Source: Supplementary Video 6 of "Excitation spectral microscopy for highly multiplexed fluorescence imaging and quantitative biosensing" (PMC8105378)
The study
The authors scan the excitation wavelength of a wide-field fluorescence microscope in step with the camera frames, keep one fixed emission band, and unmix the excitation spectrum at each pixel. They use this to image several labels at once and to read fluorescent biosensors in live cells.

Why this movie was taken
It is part of the absolute pH imaging. A live, untreated COS-7 cell expresses Mito-pHRed, a pH-sensitive fluorescent protein targeted to the mitochondrial matrix. The protonated and deprotonated forms are unmixed at each pixel and converted to pH. Single panel: colour codes matrix pH (the scale is in the paper's figure and is not printed in the movie), so hue, not brightness, reports pH. Eight excitation wavelengths at 10 camera frames per second give one pH map every 0.8 s. The printed clock runs from 0.0 to 286.4 s; about half of the file's frames are duplicates. Scale bar 5 µm.

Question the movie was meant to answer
What do matrix pH and the mitochondria themselves do over several minutes in an untreated cell, and does this differ between mitochondria?

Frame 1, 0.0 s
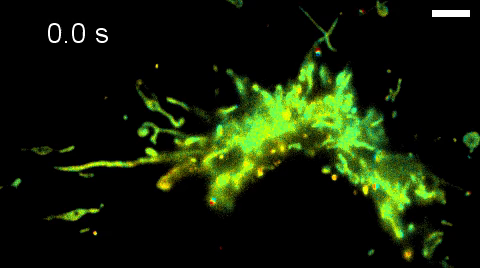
Mitochondria in this COS-7 cell keep their matrix alkaline by pumping protons out through the respiratory chain. ATP synthase and other carriers let protons back in, so matrix pH, typically near 8 in other healthy cells, reflects the balance between these fluxes. Mito-pHRed sits in the matrix and reports that balance through the ratio of its protonated and deprotonated forms. Meanwhile, motors carry mitochondria along microtubules, and fusion and fission remodel them. With no drug added, the movie asks how steady pH is and whether individual mitochondria differ.

At the start most of the population shares a similar matrix pH. Mitochondria crowd into a crescent around an empty region that is probably the nucleus, and overlap too densely there to be read individually. Toward the periphery they separate into long tubules, some hooked or locally swollen, and short isolated pieces, where pH can be followed one organelle at a time.

The uniformity is not complete: several small round bodies along the inner edge of the crescent and in the periphery read toward the alkaline side of the main network. The direction comes from a companion cell given the uncoupler CCCP, on the same scale, where proton leak drives the reading the other way. Weak proton pumping or an acidic lysosome would therefore not explain them; they may be small mitochondria with a more alkaline matrix, or granules whose own fluorescence distorts the value. Puncta split into opposite extremes probably moved during the excitation scan, so those values are unreliable.

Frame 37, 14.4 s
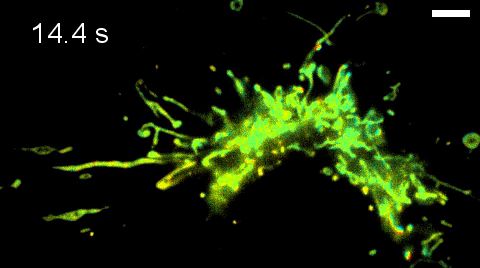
The mitochondrial network holds a nearly constant matrix pH while its parts keep moving, as expected if proton pumping and return stay balanced. The left arm still reads slightly differently from the right, though uneven illumination could contribute.

A small body at the crescent's lower left edge travels about 1.5 µm outward in roughly 7 s, then nearly stops. This directed run and pause suggest motor transport. Its paired extreme readings merge into one value by 14.4 s, supporting the view that motion had corrupted them. Several stationary inner-edge bodies, however, keep their offset, so motion cannot explain all the differences; their identity remains open.

Beyond the top of the crescent, two thin crossing tubules shift, and one tip reaches about 2 µm farther out, probably pulled along microtubules. The sharper network after 7.2 s reflects refocusing, so newly resolved branches and rings are not evidence of fusion or fission.

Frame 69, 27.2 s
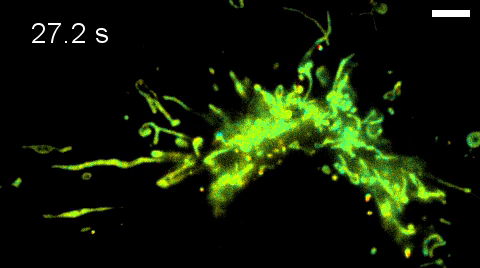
The matrix keeps its proton balance while the network is pulled about: most mitochondria hold their earlier pH reading, so the remodelling brings no obvious change in matrix pH.

One tubule on the upper right of the crescent stays put until about 19 s, then its tip advances roughly 1.5 µm outward by 27.2 s. Nearby, the longer of the two crossing tubules swings inward and bends upright rather than extending further. Kinesin pulling or attachment to growing microtubules could drive the extension; bending of an underlying microtubule could explain the swing. The isolated spindle at lower left draws out a thin tip, and a loop at lower right opens into an arch. Neither shows clear fission or fusion.

A round body atop the crescent alternates between paired extremes and a nearly single value while staying in place, so small motions, not pH spikes, probably cause those readings. The offset of the inner-edge bodies persists, making a real pH difference more plausible.

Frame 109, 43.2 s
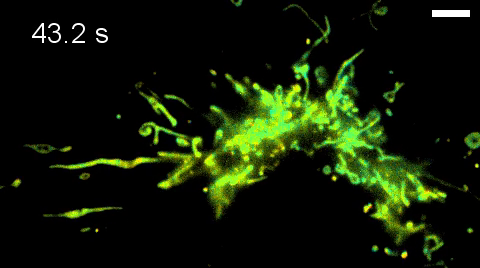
Matrix pH holds steady while tubules keep extending, so shape change at this scale still brings no visible upset to the proton balance. The upper-right tubule's tip creeps another 1.5 µm or so outward, more slowly than before, and the spindle at lower left keeps lengthening. A thin tubule also emerges from the left arm along the edge of the probable nucleus, so extension is not only toward the periphery. Motors or growing microtubules could drive all three.

Just above the crescent, a small body stays near one spot until about 35 s, moves over 1 µm by 38.4 s, then pauses, a stop-and-go pattern typical of motor transport. On the inner side of the right arm, two bodies come together by about 35 s; contact does not establish fusion. The lower-right arch folds back toward a ring, so its earlier opening was reversible bending.

The round body atop the crescent splits into opposite extremes at 40.0 s and recovers by 43.2 s, again favouring motion over a pH spike.

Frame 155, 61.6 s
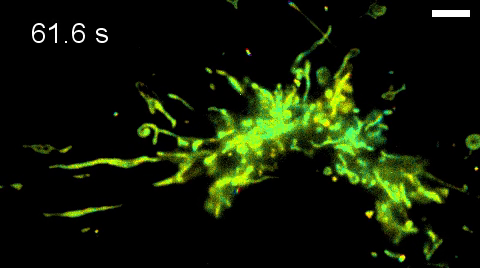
A connected-looking patch of mitochondria at the upper right of the crescent abruptly turns more alkaline, the first clear break in the balance. The shift starts in a rounded body within the patch at about 45 s and takes in the adjoining tubules and round bodies by 46.4 to 48 s. It is strongest around 48 to 50 s, then eases, with recovery incomplete at 61.6 s. These mitochondria stay in place and change coherently while close neighbours do not, so motion cannot readily explain it.

The direction follows from the CCCP-treated companion cell, where proton leak moves the reading the opposite way. A fast alkaline rise with slower decay resembles the spontaneous matrix pH flashes of other cells, which coincide with drops in membrane potential: as the electrical part of the proton-motive force falls, the pH part grows (PMC3981180). Potential was not measured here. The sharp boundary suggests electrical coupling within the patch. In those cells flashes cross between contiguous mitochondria without matrix mixing, so one continuous matrix is not required.

Elsewhere pH holds. On the upper left, a blunt mitochondrial end draws out a roughly 2 µm thin tubule from about 53 s, probably by motor pulling, without a comparable pH shift.

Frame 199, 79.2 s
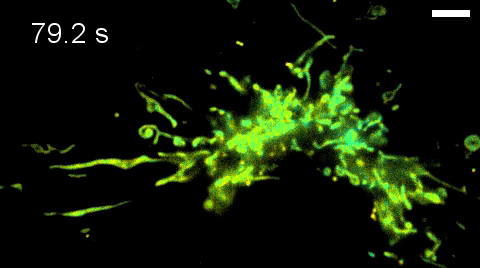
The alkaline patch at the upper right restores its proton balance, so the shift was a reversible excursion rather than lasting damage. Its tubules and round bodies still stand out at 64.0 s, fade back together through 70.4 s, and regain their own earlier reading by about 77 to 79 s. The excursion thus took only a few seconds to develop but some 30 s to clear. This supports a matrix pH flash, although flashes recorded with a related probe in HeLa cells last about 8 s (PMC5331265). The slower return here probably reflects gradual recovery of membrane potential and of ion exchange. Sustained uncoupling is unlikely, because it should acidify the matrix.

The small inner-edge bodies keep their offset throughout, so theirs is a lasting difference of another kind.

Shape changes continue without a comparable shift. The upper-right tubule's broad end thins to a short forked tip, the end of the long crossing tubule bends sideways, and the lower-left spindle's thin tip gains about 1 µm.

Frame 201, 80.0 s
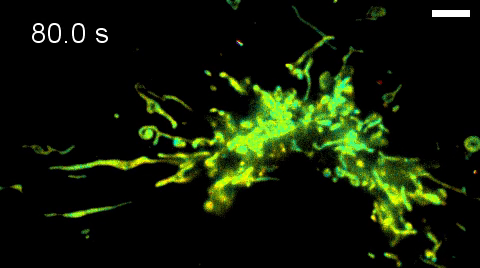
The mitochondria show no new pH event in this single 0.8 s step. The recovered patch at the upper right stays close to its neighbours, with no sign of a second excursion, and the network keeps its shape and branching.

Many tubules and rounded ends do look more mottled, but their readings shift in opposite directions, often along opposite edges of the same mitochondrion. A real change in proton pumping or leak should shift a continuous matrix more coherently, so slight movement or focus drift during the excitation scan is the likelier cause. An isolated mitochondrial fragment above the crescent breaks into paired extremes, as moving bodies did earlier.

One small body at the inner edge of the right arm loses its distinct alkaline-side reading in this map. Because it does so in the same step as the general mottling, this is probably the same scan error rather than a pH change. Other inner-edge bodies below the left arm still differ, leaving a lasting difference possible.

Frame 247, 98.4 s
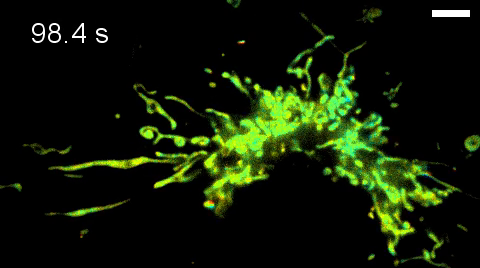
Matrix pH returns to a common reading across most of the network, but the recovered upper-right patch slips mildly past its original value to the acid side by about 88 s and stays there at 98.4 s. Its neighbours just below change less, so this is probably a small rebound after the alkaline excursion. The mottling at 80.0 s clears by 83.2 s, too briefly and incoherently for a proton-balance change, so movement or focus is the better explanation. The small right-arm body regains its distinct reading at once, as that predicts. The left-right offset persists.

A small body that had reached the blunt tubule end above the crescent by about 69 s runs about 3 µm back inward by 86.4 s, then parks beside the thin branch. It was already separate before it reached that end, so motor transport of an independent organelle fits better than fission. Its reading is split while moving yet lies toward the alkaline side when parked, so it is not acidic content.

The tubule beside the probable nucleus steadily retracts about 1.5 µm, reversing its earlier growth. The upper-right tubule lengthens again while the long thin tubule slides toward it; their contact at 98.4 s is not yet evidence of fusion.

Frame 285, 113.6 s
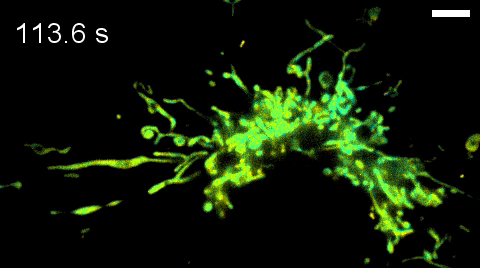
Matrix pH stays balanced in an isolated mitochondrion that changes shape sharply. The lower-left spindle, smooth and tapered at 98.4 s, narrows beside its swollen middle by 104.0 s. By 113.6 s it resembles beads on a thread, with its inward tip drawn back about 1 µm. This looks like pearling, which in other cells can follow a rise in membrane tension, matrix swelling or calcium entry (PMC13627768). The beads keep nearly the same reading, so no loss of proton balance accompanies it. Fission is unproven, since threads too thin to resolve could still join them.

The small body parked beside the thin branch resumes moving, most clearly around 108.8 s, and reaches the hooked tubule end about 2 µm away by about 110 to 111 s. That end briefly takes on an offset reading, which eases by 113.6 s. Fusion with matrix mixing could do this, but so could simple overlap, so the body's identity stays open.

The recovered upper-right patch shows no second alkaline excursion and remains mildly on the acid side of its original value.

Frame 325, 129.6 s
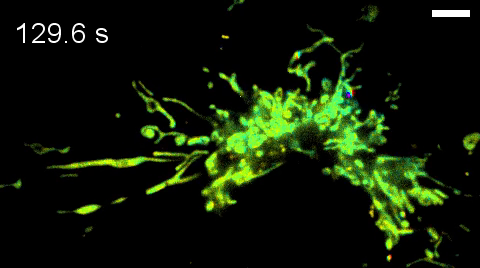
Matrix pH stays close to its earlier balance while transport and reshaping continue. The small body at the hooked tubule end moves on between about 118 and 125 s, travelling roughly 2.5 µm along the tubule before nearly stopping. It still reads differently from the tubule, while the hook returns to the network's reading. This weakens my earlier suggestion that the body had fused and mixed its matrix there; probably it is a separate organelle carried along a nearby microtubule.

The hook and the neighbouring thin branch come into contact as the branch tip bends, but fusion is unproven. The tubule beside the probable nucleus grows out again by about 3 µm, mostly by 125 s.

In the lower-left spindle, the gap between the swollen middle and inner bead widens. That favours fission after pearling, although an unresolved thread could remain. Both pieces keep similar readings, as intact proton pumping would allow.

Paired extremes beside the recovered upper-right patch at 129.6 s probably reflect motion, not a second excursion.

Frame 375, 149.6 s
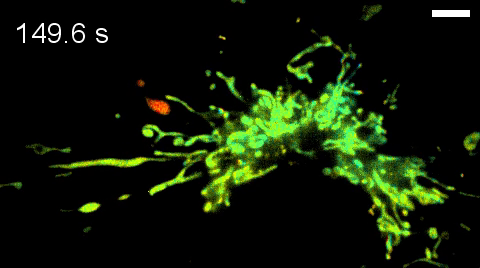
A looped mitochondrion to the left of the crescent abruptly loses its proton balance and then collapses in shape, the strongest pH break so far. It keeps its usual reading and form until about 140.8 s. By 142.4 s it turns alkaline unevenly while still tubular, its inner tip lagging, so the pH change begins before the collapse. By 146.4 s the roughly 7 µm tubule has shortened to a teardrop about 4 µm long and 1.8 µm wide. A thin separate-looking mitochondrion lying alongside its outer end shifts in the same map and rounds into a small ball, so the ball is not a piece pinched off the tubule. A hidden link or electrical coupling could join the two; a shared local trigger is also possible.

The direction argues against a sustained leak or pore, which should acidify the matrix as CCCP does. A sudden drop in membrane potential with pumping still running, as in the pH flashes of other cells (PMC5331265), fits better. In neurons, spontaneous redox events come with similar shortening and rounding of mitochondria (PMC4802380). The outline's area hardly changes, so this is mainly contraction; some swelling is possible. Retained probe argues against rupture. The reading eases slightly by 149.6 s without shape recovery. Other close neighbours stay normal.

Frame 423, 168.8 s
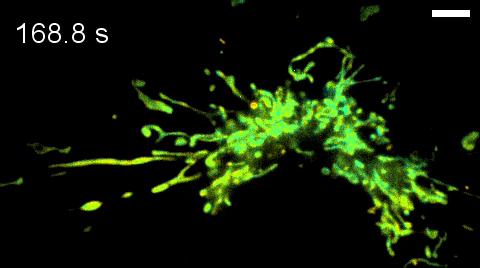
The collapsed mitochondrion to the left of the crescent recovers, so its break in proton balance was reversible. Its alkaline reading eases steadily from 149.6 s and rejoins its starting value by about 166 to 168 s. Meanwhile the teardrop lengthens from roughly 4 µm to over 5 µm, and by 159.2 s a thin stalk reaches out toward the rounded neighbour beside its former outer end. The neighbour's reading recovers in step, supporting a link or electrical coupling between the two, though membrane contact is not resolved. Regained membrane potential would fit, with re-extension pulled by motors or by the tubule's own elasticity. The outline does not shrink as the shape recovers, so expulsion of swelling water is not supported.

A round body at the crescent's upper left then begins to shift in the same alkaline direction, faintly at 165.6 s and clearly by 168.8 s, without moving. This may be another isolated excursion.

At the upper right, a thin tubule shoots out over 2 µm between about 156 and 162 s, probably motor-pulled; its split tip reading clears as it slows.

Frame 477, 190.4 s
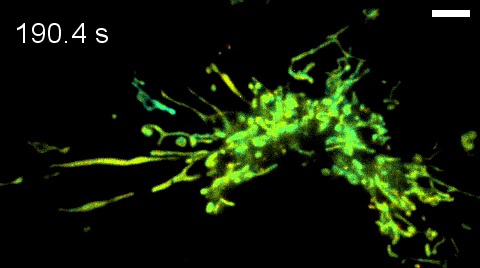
The once-collapsed mitochondrion left of the crescent overshoots rather than settling at its earlier proton balance. Its reading drifts past the network's to the acid side from about 170 s and is near its most distinct by 182 to 190 s. Its small rounded neighbour overshoots with it, further evidence that the two are coupled. The body regains an open loop toward its outer end. This is probably a rebound acidification: as membrane potential returns, the pH part of the proton-motive force may fall below its old level until matrix ions readjust.

The round body at the crescent's upper left completes its own alkaline excursion without moving: it stays shifted through 176 s, eases from about 180 s and matches its neighbours by about 190 s. It is therefore probably a mitochondrion with a brief pH event. A tapered tubule just outside it turns mildly alkaline at about 190 s.

The lower-left pearled spindle smooths into one continuous, roughly 10 µm tubule, mostly by 179 s. This weakens my reading of fission: a hidden thread probably persisted, though refusion is possible. Its reading barely changes.

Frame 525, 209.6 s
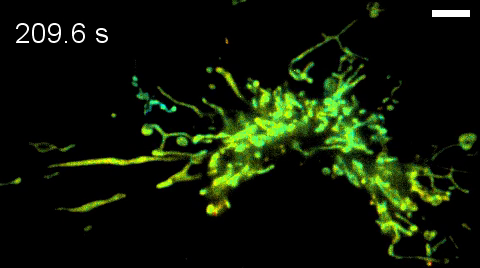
The once-collapsed mitochondrion left of the crescent stays on the acid side of the network and now pearls. Its looped body becomes uneven by about 200 s, and by 209.6 s it is a row of small beads and a thin, wavy segment. All the resolved pieces keep the overshot reading, so the rebound has lasted some 20 s more without visible correction, probably because matrix ions are still out of balance. Membrane tension could drive the beading. Unlike the spindle's earlier pearling, this follows a pH disturbance. Fission is possible, but hidden threads misled me here before. The round body at the crescent's upper left likewise drifts slightly past its neighbours to the acid side, so a rebound is not peculiar to the collapsed mitochondrion.

Near the probable nucleus, a thin tubule spans roughly 2 to 3 µm between the right arm and a short inner tubule, mostly after 206.4 s. Motor pulling followed by contact would fit; fusion is unproven, and their similar readings cannot test it. The lower-left spindle retracts its inner tip by about 1 µm and blunts it. The tapered upper-left tubule stays mildly alkaline, and the left arm's lower end begins a similar faint shift; most of the rest holds.

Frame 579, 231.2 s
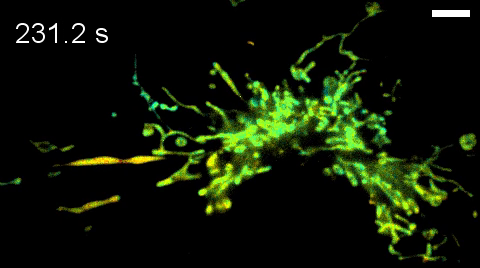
The longest peripheral mitochondrion, a roughly 16 µm tubule left of the crescent, abruptly turns alkaline and contracts. Its reading is normal at 220.0 s and shifted along most of its length by 220.8 s, when it is still thin. By 221.6 to 222.4 s, just one or two maps later, it has drawn up into two spindles spanning about 12 µm. This repeats the earlier collapse in direction, and nearly in order, supporting a drop in membrane potential coupled to contraction. Its outline loses about a tenth of its area, so swelling does not explain the shortening. A narrow neck again links the spindles by 231.2 s, so fission is unlikely, and the reading is starting to ease.

By 222.4 s the lower-left spindle and a short mitochondrion at the edge of the left arm shift more mildly in the same direction without collapsing. Onsets within a few seconds suggest a shared local signal, such as calcium or an oxidant, and pH events in neurons also occur in clusters (PMC4802380). Coincidence is possible.

The once-collapsed mitochondrion keeps its overshot reading as its beads draw into a finer chain. Between about 226 and 231 s it sends a roughly 3 µm thread toward the branched tubule below, probably by motor pulling. That tubule's reading does not change, so nothing yet indicates matrix mixing.

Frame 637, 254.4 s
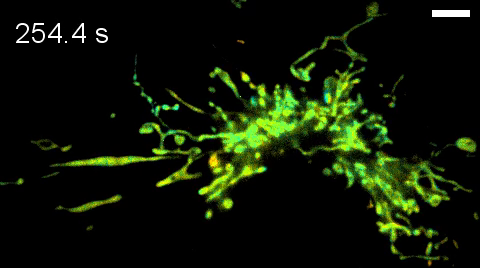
The longest peripheral mitochondrion restores its proton balance and shape together, as the earlier collapsed one did. Its alkaline reading eases steadily from 231.2 s and matches its starting value by about 248 to 252 s. Meanwhile the neck fills, mostly by 243 s, and the two spindles become one tapered tubule of about its former 16 µm length. Continuity through the neck argues against fission. Its outline is now somewhat larger than before the collapse, so the matrix may be swelling as pH recovers rather than losing water. No clear overshoot shows yet.

The lower-left spindle recovers by about 246 s, but the short mitochondrion at the left arm's edge shifts further by 235 s and stays moderately alkaline. Two more mitochondria shift the same way: a thin tubule above the left arm from about 238 s, and a round body atop the crescent by 243 s. These staggered onsets and unequal recoveries weaken my idea of one shared trigger, though a spreading signal remains possible.

The upper-left round body that flashed earlier now reads distinctly acidic, as the beaded mitochondrion still does; both are probably in slow rebound. The beaded mitochondrion's thread still touches the branched tubule without shifting that tubule's pH. A short tubule nearby pearls by about 243 s at a normal reading, so pearling does not require a pH break.

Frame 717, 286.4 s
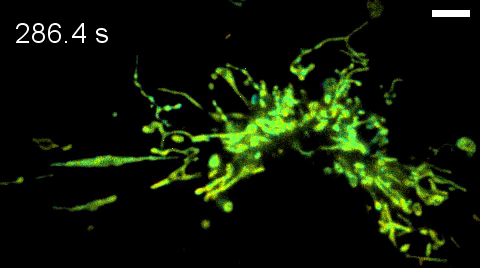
The alkaline mitochondria restore their proton balance one after another, so by the end every large alkaline excursion seen in this untreated cell has reversed, though some have swung to the acid side. The short mitochondrion at the left arm's edge first takes a second, sharper step between about 256 and 261 s, rounding up as it does so. It then eases steadily, matches its neighbours by about 280 s and reads slightly past them at 286.4 s. The thin tubule above the left arm recovers more gently.

The longest peripheral mitochondrion drifts past the network's reading from about 256 to 260 s, and the lower-left spindle does the same mildly. The longest mitochondrion also widens, its outline about a fifth larger than before its collapse, so any swelling accompanies recovery. The upper-left round body stays acidic to the end. Rebound acidification may thus be a general part of recovery, probably because membrane potential returns before matrix ions re-equilibrate. The beaded mitochondrion's own overshoot finally lessens by 286.4 s, over two minutes after its collapse; its thread persists.

The body atop the crescent draws out into a beaded tubule about 5 µm long as its reading normalizes, so it was probably a compact mitochondrion, pulled by motors. Matrix pH is steady across most of the population but punctuated by staggered, reversible alkaline excursions in individual mitochondria.

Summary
Mitochondria hold matrix pH by balancing respiratory proton pumping against proton return, while motors and membrane remodelling reshape them. Most of this cell's network keeps a common Mito-pHRed reading for 286 s as tubules extend, retract, bend and pearl (the lower-left spindle, 113.6 s).

Individual mitochondria or local groups break that balance by turning alkaline. The direction comes from a CCCP-treated companion cell, in which uncoupling moves the reading the opposite way. A patch at the crescent's upper right shifts together from about 45 s and recovers by about 77 s. A tubule left of the crescent and a small neighbour shift by 142.4 s, shorten and round by 146.4 s, recover by about 168 s, then overshoot to the acid side for nearly two minutes. The longest peripheral tubule repeats the sequence from 220.8 s and re-elongates by 254 s. Several others shift more mildly or without comparable shortening between about 165 and 281 s.

These events resemble matrix pH flashes, in which a drop in membrane potential is offset by a larger pH gradient (PMC3981180). Membrane potential was not measured here, and no fission or fusion was proven.

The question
Matrix pH is steady across most mitochondria, but it differs between them: individual mitochondria make staggered, reversible alkaline excursions lasting roughly 20 to 60 s, several followed by a longer acid-side rebound. The clearest evidence is at 45 to 77 s (patch), 141 to 190 s (first collapse and rebound) and 220 to 254 s (second). Meanwhile mitochondria move, stretch and bead, usually without a pH change.

Without the printed scale, the size of the shifts remains unknown. Split readings on moving bodies are artefacts, the left-right offset may be optical, and the crowded crescent hides individuals. Similar excursions appear in two other cells of the study without drug, so they are not unique to this one, but imaging light may provoke them.

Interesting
1. In the first collapse the matrix turns alkaline while the tubule is still long, and contraction follows within about 4 s; in the second they are almost simultaneous. Neither outline grows much at collapse, and the second mitochondrion widens only during recovery, so contraction comes first and swelling, if any, later. The order is fairly certain; the mechanism is not. Test with TMRM and matrix calcium imaging, with cyclosporin A and lower light doses.

2. Both collapsed mitochondria rebound to the acid side, the first for roughly two minutes. Membrane potential may return before matrix ions re-equilibrate. I am confident of the overshoot, less of its cause. Test by imaging potential and pH together, or by altering potassium/proton exchange.

3. Excursions are shared by neighbours: the patch has a sharp boundary, and the first collapsed tubule and the thin mitochondrion beside it shift, recover and overshoot together. Electrical coupling without matrix mixing is plausible, with moderate confidence. Test by photoactivating matrix GFP in one partner while imaging membrane potential.

